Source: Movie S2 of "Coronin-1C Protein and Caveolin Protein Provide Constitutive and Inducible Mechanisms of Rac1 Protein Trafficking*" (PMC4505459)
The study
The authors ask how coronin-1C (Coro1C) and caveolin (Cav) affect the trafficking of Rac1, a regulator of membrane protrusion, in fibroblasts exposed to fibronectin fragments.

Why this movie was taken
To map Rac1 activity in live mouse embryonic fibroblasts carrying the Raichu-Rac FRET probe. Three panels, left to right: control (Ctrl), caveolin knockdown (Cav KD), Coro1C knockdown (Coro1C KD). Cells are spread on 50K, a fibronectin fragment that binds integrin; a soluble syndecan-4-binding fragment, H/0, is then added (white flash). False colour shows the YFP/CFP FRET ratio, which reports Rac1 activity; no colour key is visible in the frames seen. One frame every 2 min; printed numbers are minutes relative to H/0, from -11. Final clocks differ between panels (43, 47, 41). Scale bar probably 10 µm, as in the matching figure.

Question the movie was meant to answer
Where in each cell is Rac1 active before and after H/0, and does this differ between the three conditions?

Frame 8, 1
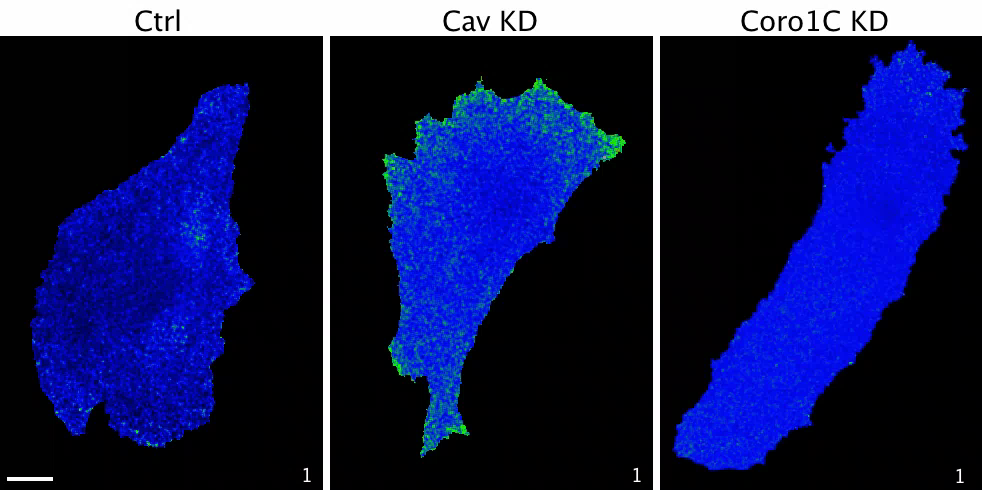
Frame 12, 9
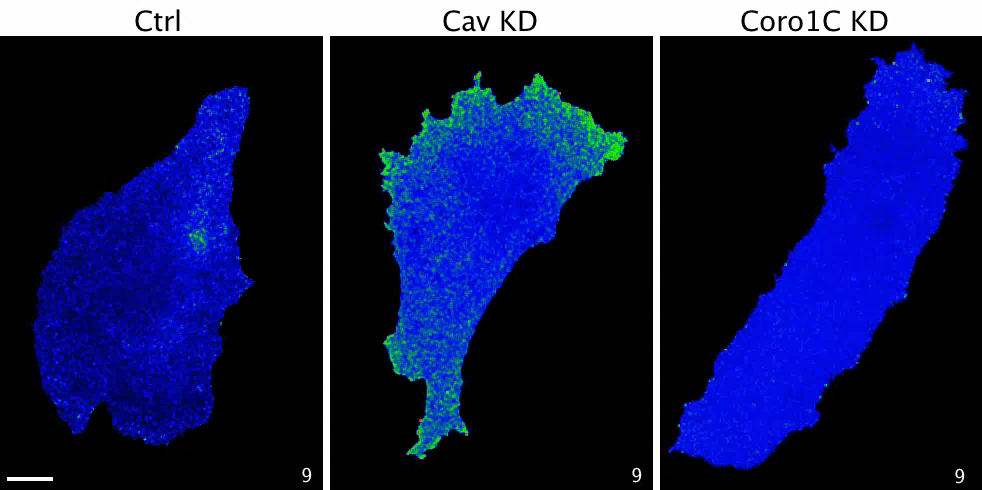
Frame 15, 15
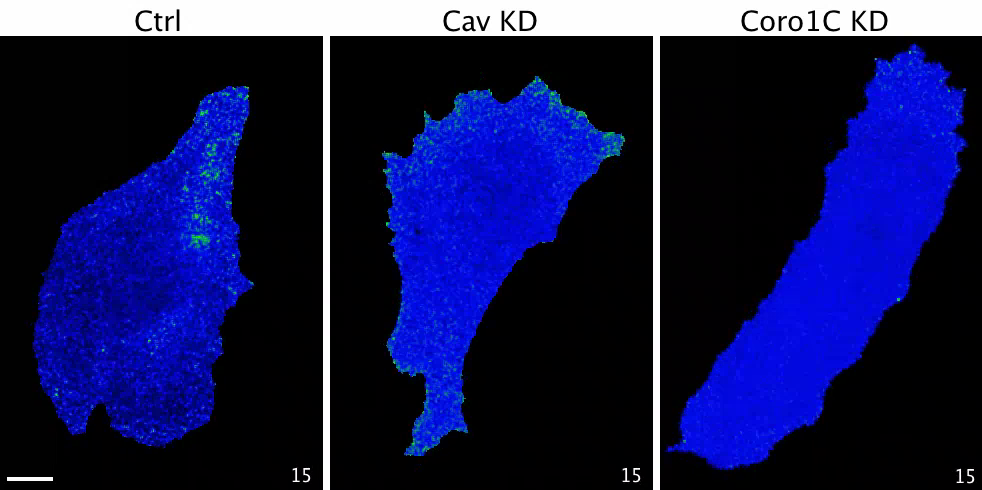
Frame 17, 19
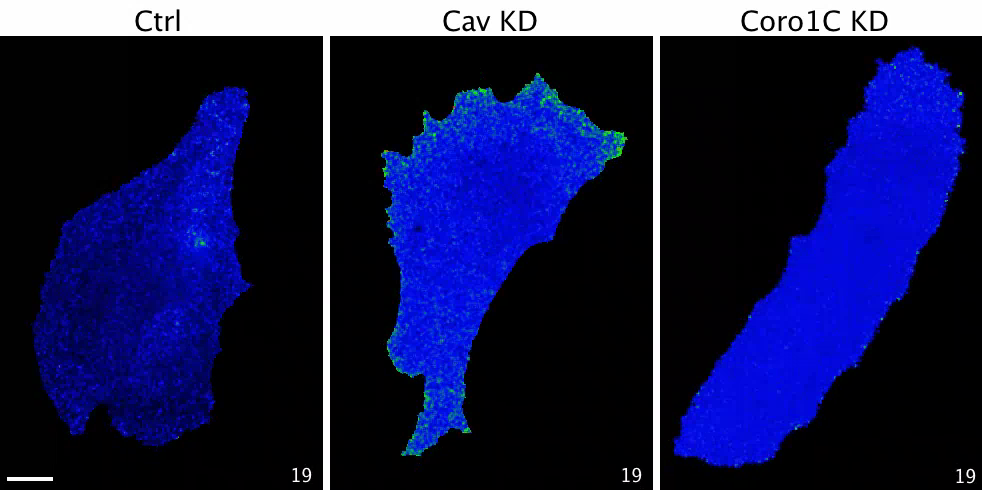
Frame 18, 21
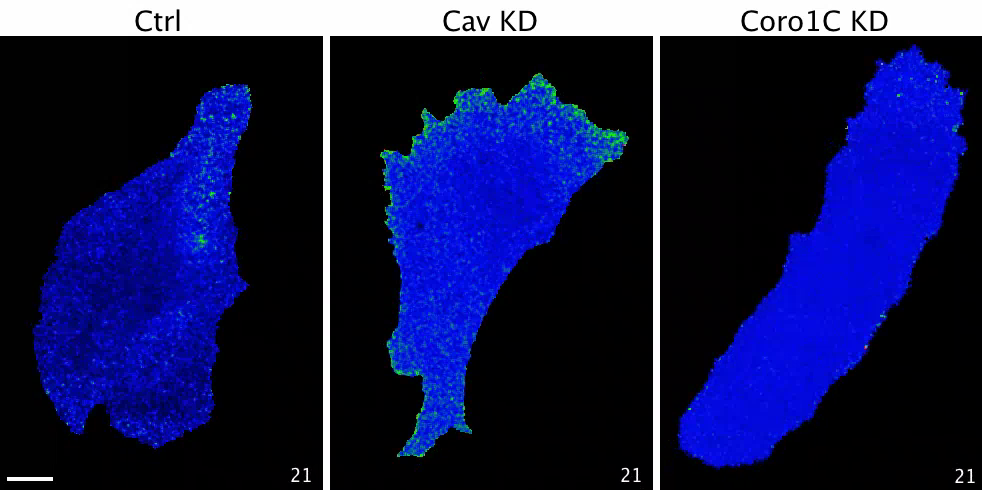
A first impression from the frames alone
Cav KD cell responds within a minute of H/0, while the control cell's lasting rise waits more than 20 minutes. The Cav KD cell is clearly up at clock 1 and peaks at 5. The control cell fluctuates near its starting range until 19-21, then climbs to a raised level by about 33. Late control activation agrees with the published peak near 30 min, but the almost immediate response without caveolin is not explained by edge selection alone. Inference: a caveolin-dependent step, such as uptake or release of a sequestered Rac1 pool, may set the delay as well as the location. One cell per condition, different starting ratios and drift in the ratio keep this tentative.

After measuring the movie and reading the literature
Without caveolin, Rac1 switches on sooner
In the 1 filmed cell lacking caveolin the Rac1 signal jumped in the first frames after a fibronectin fragment was added, while the 1 control cell rose weakly early and mainly after 21 minutes; the paper already reports this speeding-up, and the exact delays cannot be trusted from two cells.

The tests this claim needs most, buffer-only addition, a dead probe and many cells, cannot be run here. What follows compares 1 caveolin-knockdown cell with 1 control cell.

Rac1 drives membrane protrusion. Fibroblasts attached through integrin receive H/0, a soluble syndecan-4 ligand, and a FRET probe reports Rac1 activity. In the knockdown cell the edge signal rises from 0.90 at -1 min to 1.28 at 1 min, peaks at 1.46 at 5 and lasts to about 11. That step is the largest of 26 changes, and six other readouts all put the change at 1 min. The control changes at 23 or 25 min and peaks at 33 in all six. The coronin-1C-knockdown cell does not jump. So the order is real for these cells.

The exact delays are weaker than the first reader thought. The knockdown cell's outline moves 4.2 pixels at the addition frame, its largest shift, so a disturbance coincides with the onset; the coronin cell also moved, by 1.8 pixels, without a signal jump. The control has a one-frame edge blip in the same frame and brightens weakly at its protrusion from 5 min. It was drifting upward before H/0, and extrapolating that drift reaches its late level in three of six readouts, though not the step shape. The knockdown cell rebounds at 23 and 37 min. None of the three other movies records Rac1 activity after H/0.

The paper reports the biology. Replicate pulldowns peak at 10 min without caveolin and 30 min with it, and re-expression restores 30 min. The text says of this movie that activation was around the whole periphery and 'accelerated'. Missing are a FRET trace and onset latency. The blots also argue against a silent 20-minute wait: average activation at 10 min is already raised in control-knockdown and rescued cells, though not in wild type.

The rescue supports a caveolin-dependent brake. Which step sets the delay is untested. The authors propose wider activation. Uptake is not excluded: caveolin-dependent release in coronin-depleted cells is well advanced by 10 min, but was seen only without coronin-1C. The nearest other paper opened, PMC4179493, finds the same 10-minute, multi-protrusion peak on removing RCC2, which shields Rac1 from activators.

Conclusion: a two-cell difference that matches a published, rescued effect. What remains new, onset within minutes and a weak early control rise, is unproven.

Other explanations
1. Disturbance at addition (stage, focus). For: 4.2 px outline shift in Cav KD in the same frame, control edge blip. Against: the signal grows to clock 5 and lasts to 11; Coro1C KD shifts 1.8 px with no jump; direction fits the blots. About 20% for the whole Cav KD rise, about 50% for a contribution at clock 1. 2. Cell-to-cell variation sets the exact latencies: rebounds at 23 and 37, blip at -3, different starting levels. About 40%; low for the direction because of the blots. 3. Control late rise is drift or noise. For: the pre-H/0 trend reaches the late level in 3 of 6 readouts; local noise CV 0.11 to 0.30. Against: change point at 23 or 25 in 6 of 6 readouts; it matches the 30 min blot peak. About 25% as sole cause. 4. Wider permitted membrane alone makes cell-wide activation look earlier, the authors' hypothesis. For: all edges rise. Against: the control protrusion itself reaches its high level only from 23. About 40%, compatible with a brake. 5. Shielding of Rac1 from activators sets the delay: RCC2 knockdown also gives a 10 min FRET peak in multiple protrusions. About 35%, not separable here. Likelihoods overlap because several can act together.

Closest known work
PMC4505459 (opened; source): same effect, peak moved from 30 to 10 min without caveolin, with rescue; no sampling between 0 and 10 min and no FRET trace. PMC4179493 (opened in passages): same probe, ligands and 2-min imaging; control FRET polarised, peak 30 min; RCC2 knockdown peak 10 min in multiple protrusions (n = 12); different gene, delay attributed to RCC2 shielding Rac1 from GEFs. PMC3202633 (opened in passages): H/0 triggers caveolin- and RhoG-dependent integrin endocytosis; Rac1 latency without caveolin not seen in those passages. PMC3559378 (search listing only): caveolin-1 and Rac1 in endothelium under TNF-alpha. Left as new: only the minute-scale onset and the weak early control rise, each in 1 cell.

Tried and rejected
Proxy dependence: rejected, 6 further readouts give the same order of onset. Pure addition artefact: not excluded after finding the 4.2 px shift, but disfavoured by the lasting rise and the shifted yet flat Coro1C KD cell. Shared fluctuation: weak correlation, inconclusive. Drift for the control's late rise: not excluded in 3 of 6 readouts. Conversion to true ratios: not attempted because of compression and colour mixing. Repeat in other movies: impossible. My earlier argument that caveolin-dependent Rac1 release is too slow (30-60 min) is withdrawn: Fig 1C shows much of it by 10 min.

